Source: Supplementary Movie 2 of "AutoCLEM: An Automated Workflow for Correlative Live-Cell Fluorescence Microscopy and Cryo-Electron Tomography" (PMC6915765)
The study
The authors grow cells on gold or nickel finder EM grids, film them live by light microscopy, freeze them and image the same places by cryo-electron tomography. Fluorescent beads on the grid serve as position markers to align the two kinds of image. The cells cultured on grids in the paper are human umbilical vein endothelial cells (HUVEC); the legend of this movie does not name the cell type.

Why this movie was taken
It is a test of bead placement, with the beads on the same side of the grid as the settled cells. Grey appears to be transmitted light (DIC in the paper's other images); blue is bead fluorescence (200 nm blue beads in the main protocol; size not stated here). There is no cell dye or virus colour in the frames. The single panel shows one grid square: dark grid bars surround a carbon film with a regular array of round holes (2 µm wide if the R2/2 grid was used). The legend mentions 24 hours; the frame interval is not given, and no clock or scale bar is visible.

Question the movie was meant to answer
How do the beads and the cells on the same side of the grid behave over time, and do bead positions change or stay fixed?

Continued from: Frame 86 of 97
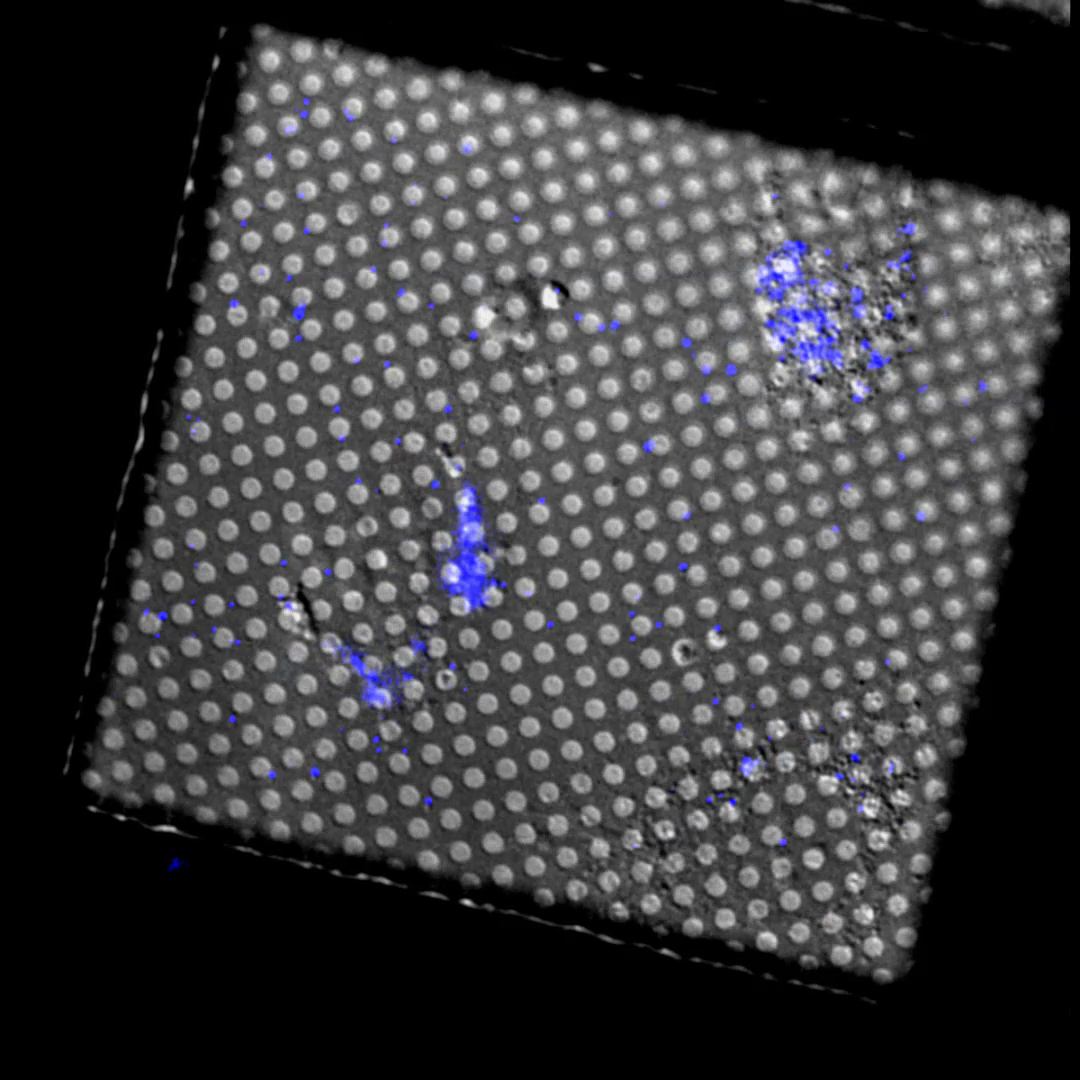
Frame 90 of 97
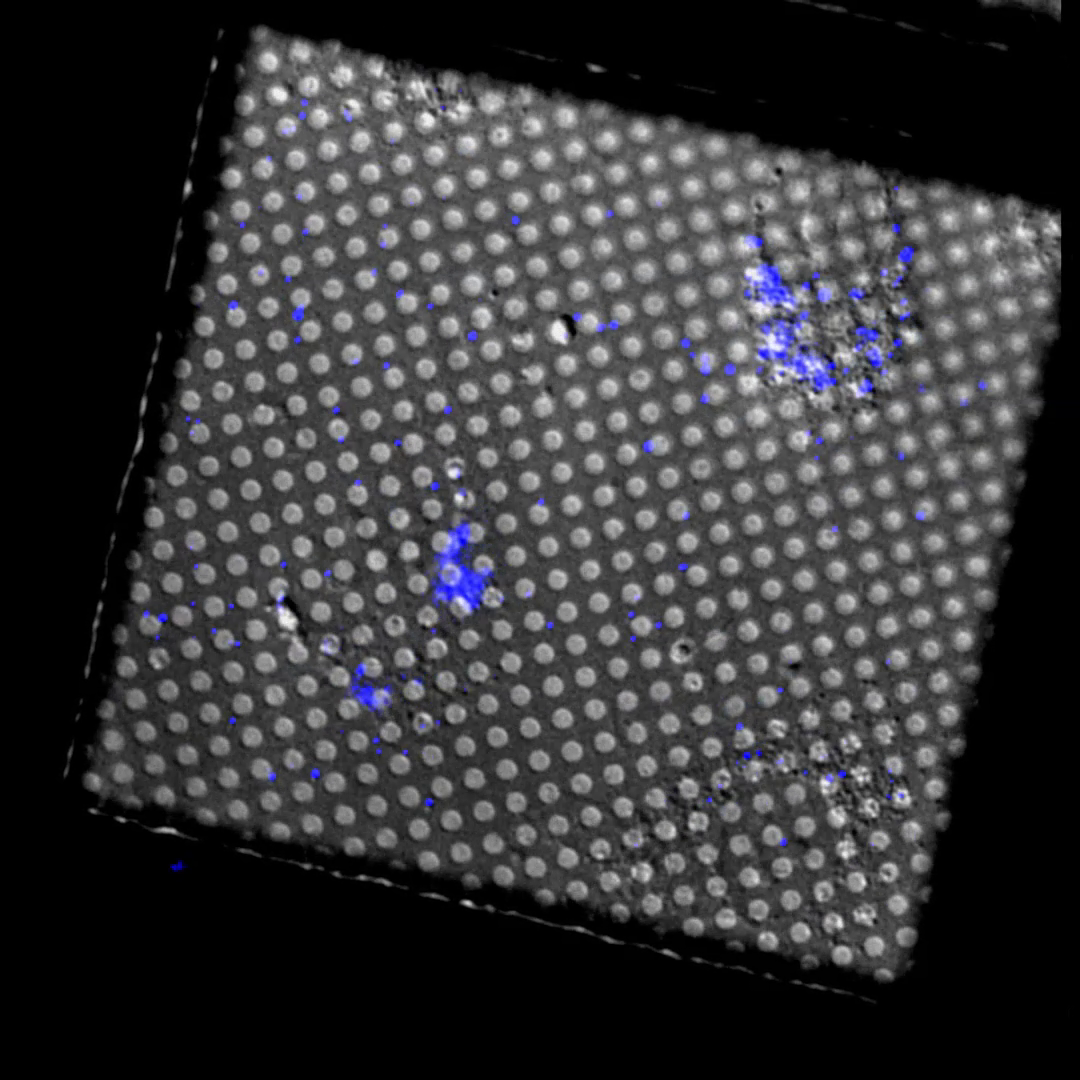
The second bead-carrying cell keeps crawling inward and reorganises its cargo. Its broad bead mass opens into an arc along one flank and the inner edge, leaving granular cytoplasm with fewer beads between. The load shifts up to about one hole spacing, while thin strands still reach back to the bar, probably retracting rear edges. The nearby bead group remains on the film, again favouring firm carbon attachment.

The newcomer continues to contract: the outer end of its bead mass advances about one spacing while the inner end barely moves, and its trailing strand follows, breaking up into small rounded bodies. Its far-end streak shrinks into a clump. The large cell's compact cluster scatters by the next frame, so that gathering was transient.

Fresh granular cytoplasm, almost bead-free, enters from the bar late in the interval. On apparently open film, one vacuole-like body slips about a spacing beside three unmoved beads and its partner disappears, while a bead beside another such body vanishes, perhaps carried off.

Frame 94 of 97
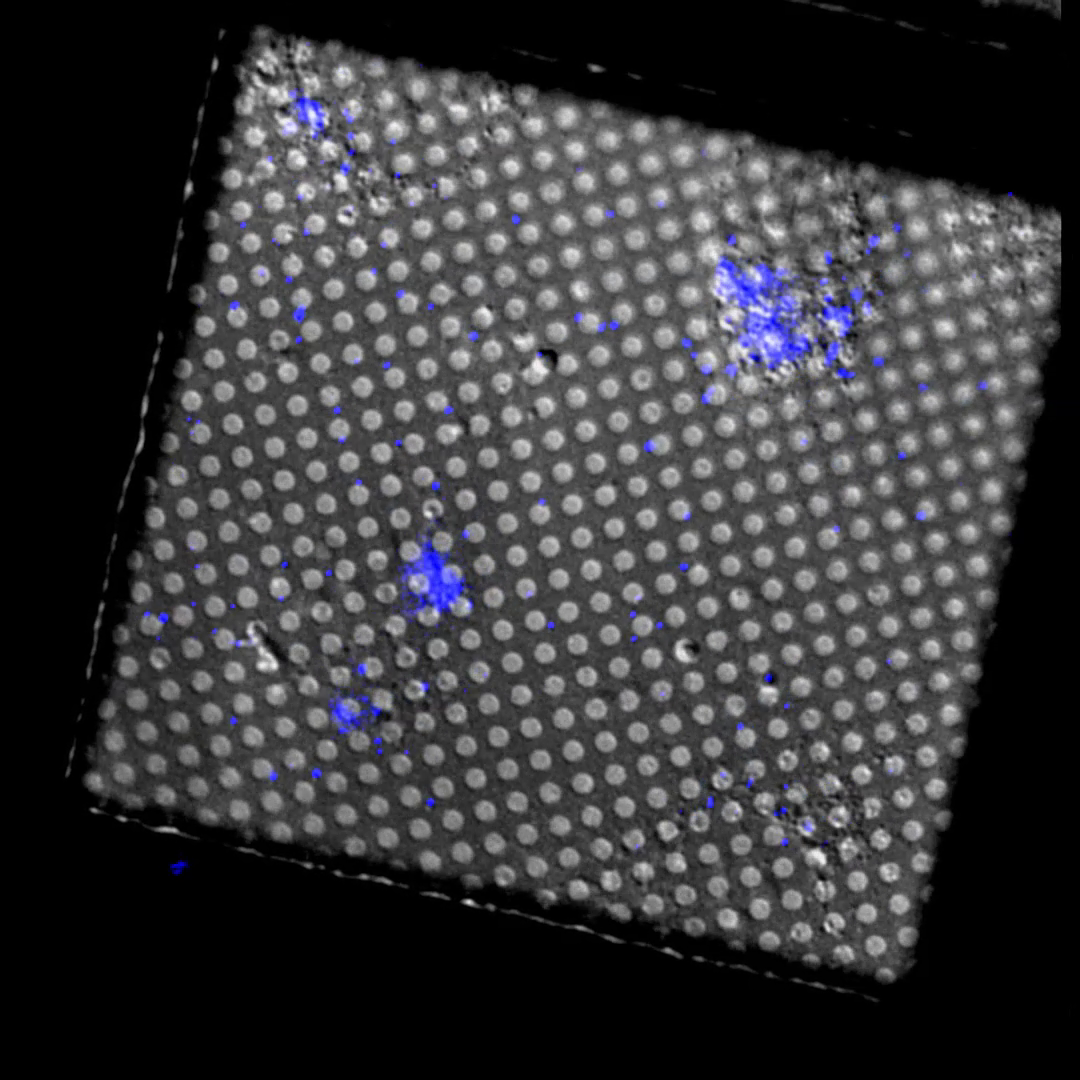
A bead-carrying cell region now crawls from the bar into the corner, so the bead-free cytoplasm in my last note was probably only its leading part. Its granules spread inward first; beads then appear behind them and gather into a cluster by the last frame, as cargo on or inside a cell body would.

The first newcomer translates nearly as a whole. Its rounded bead mass, far-end clump and refractile body all move about one hole spacing the same way, and its trailing strand shortens. A single bead is uncovered at the edge of the departing mass. It has been at this position since early in the movie, before this cell arrived, so it stayed bound to the carbon while a loaded cell passed across it.

The second bead-carrying cell closes its arc into a dense mass and shifts sideways by up to a spacing, reaching the small fixed group, which largely holds.

The large cell's granules compact and its beads rearrange. On apparently open film, a vacuole-like body slips about a spacing with bead signal on it, while three neighbouring beads hold: cargo and landmarks side by side.

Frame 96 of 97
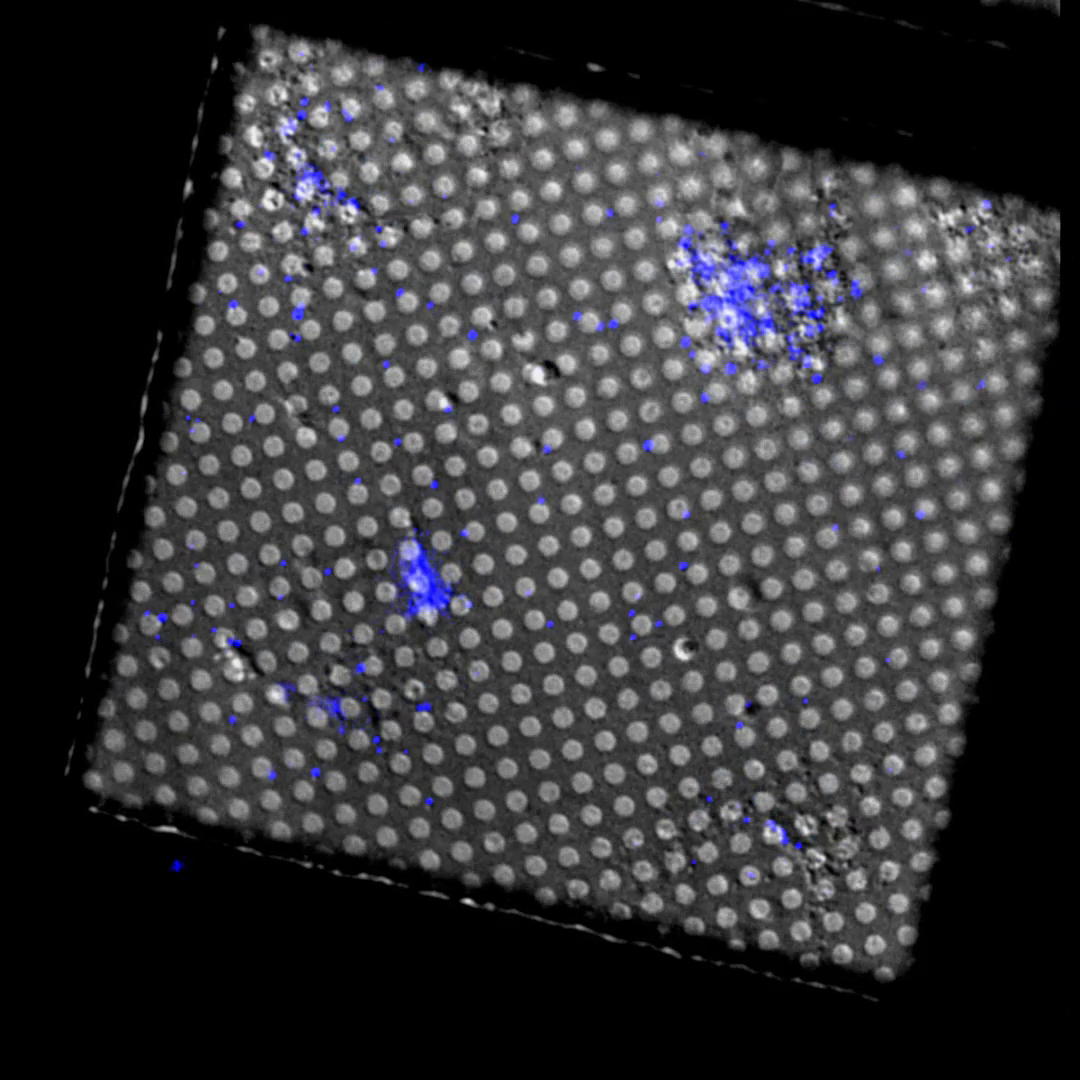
The corner cell now crawls inward from its bar, its bead cluster travelling about two hole spacings and fraying into a trail as its granular cytoplasm spreads, as expected of cargo rearranging within or on a moving cell. The second bead-carrying cell shifts its load about one spacing in the same general direction as before. Its dense mass opens and spreads, so that packing was temporary too, while the small group at its margin largely holds.

The newcomer's main bead mass narrows into a wedge; stretching along the cell could do this, though nothing here reports tension. Its far-end clump draws out into a faint streak toward the refractile body, which moves about one spacing farther. The large cell quickly gathers scattered beads into a compact cluster.

On apparently open film, one vacuole-like body slides past an unmoved bead. A small dark body also travels about one spacing with a bead riding on it, while a firmly placed bead beside its path stays still. An unseen thin cell probably carries the pair. The remaining lobe of the large clump and many single beads hold, so only beads that resist cell traffic are dependable markers.

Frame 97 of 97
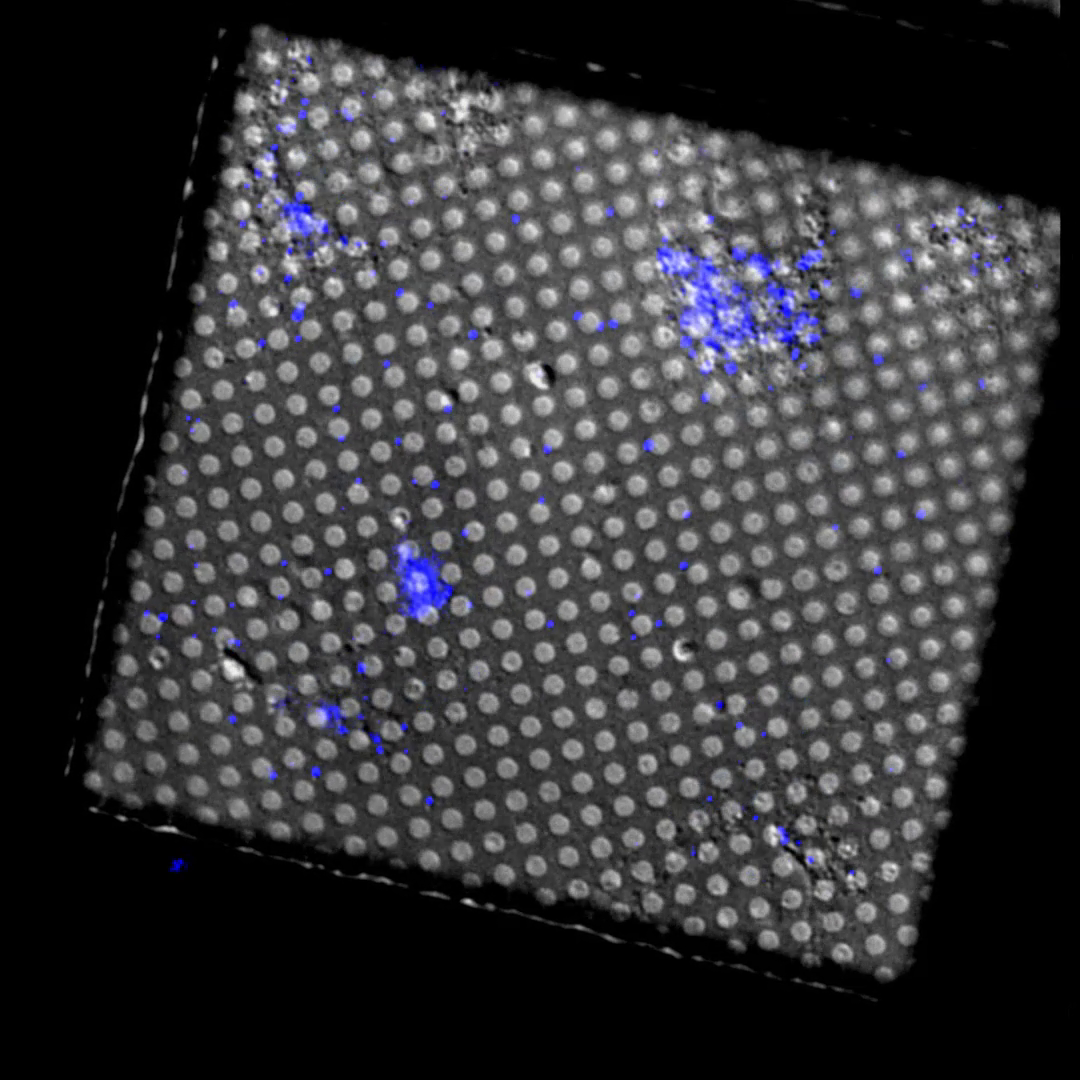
The cells are still crawling and re-sorting their beads as the movie ends, so the cargo never settles. The corner cell's bead cluster moves inward by about one more hole spacing and tightens, with loose beads trailing behind. The second bead-carrying cell draws scattered beads into a more continuous mass, probably by surface flow or vesicle transport. The newcomer's wedge of beads shortens and rounds again. Its far-end streak fades while the clump beside it brightens. The large cell's cluster shrinks and separate beads appear beyond it.

Granular cytoplasm at the opposite end of the second cell's bar now carries more beads, in keeping with incoming cargo.

On apparently open film, the larger vacuole-like bodies barely move, but the small dark one travels almost another spacing with its bead. The three beads near the largest body hold, as do most single beads. Side alone therefore does not make a bead a landmark: those stuck firmly to carbon serve, while cell-borne beads do not.

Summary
Migrating cells, probably HUVEC, share the carbon film with beads and turn some of them into cargo. Times are frame numbers; if the 97 frames span the legend's 24 hours, they are about 15 minutes apart. By frame 6 the corner cell's beads were shifting with its granular cytoplasm. A newcomer reached the film by about frame 24. By frame 41 it was a ring of granules around a smooth zone that probably contains the nucleus, with a dense bead cluster at one end. It had passed over a bead clump, which stayed behind.

A second bead-carrying cell advanced from a bar by frame 55 and was heavily loaded by frame 59. By frame 86 the newcomer's load had condensed into compact masses. Another loaded cell had entered the corner by frame 94. To frame 97 these loads kept moving, dispersing and regathering. Actomyosin traction and retrograde actin flow probably move surface-bound beads, while vesicle transport would move engulfed ones. Beads held firmly by the carbon resist both.

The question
The movie answers it partly: beads on the cell side do both. Of 117 bead spots that were stable through the first 20 frames, 85 (about three quarters) were still in place through most of the last 20. They include beads that the newcomer and the second cell crossed without dislodging. Only about 40% of all spots visible in frame 1 remain at their positions in frame 97, because beads already in or on cells and loosely stuck beads moved. The share of bead signal away from long-held positions rose from about 37% to about 71%, partly because incoming cells brought beads, so it is not a measure of uptake alone. One loose bead came to rest against the large clump by frame 20, left it around frame 44 and drifted nearly four hole spacings by frame 64, partly before any granular cell body was near. One of the clump's two original lobes was lost at frames 77–78, so long stability can end.

The legend states that cells take in beads, and most are taken in after 24 hours. The movie agrees that much bead signal becomes cell-borne, but does not show whether cargo is internal. Uptake is plausible: HUVEC internalise particles of about 200 nm within 24 hours (PMC13379464). Same-side beads are not uniformly reliable markers. If the holes are R2/2 and the frames 15 minutes apart, the newcomer's front advanced about 6 µm per hour over frames 30–41. Beads on the opposite side are not shown.

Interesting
Bead loads differ greatly between cells. The newcomer and second cell carry dense masses, while the large cell carries few, although beads lie near it. They may differ in uptake or in the ground they have swept. Tracking bead load against path length, with dynamin or macropinocytosis inhibitors, would help. Bead chemistry could be tested too: in phagokinetic-track assays, migrating cells cleared carboxylated beads but not firmly attached aldehyde-modified ones (PMC2195451).

Cargo repeatedly condenses and disperses (frames 41–97). Film-bound beads brighten and dim along with some of the fine haze, notably at frames 52 and 56–58, so only the movement of the dense clusters is secure. Membrane and LAMP1 markers with confocal stacks would locate the beads, and nocodazole or blebbistatin would test the motor system.

Vacuole-like refractile bodies are conspicuous in later frames (59, 86, 97), some where no cell body is resolved, and a small one carries a bead across the film in frames 94–97. They could be macropinosomes, stress vacuoles or fragments on thin lamellae; I am unsure. A membrane dye, fluid-phase dextran, and bead-free and low-light controls would separate these.

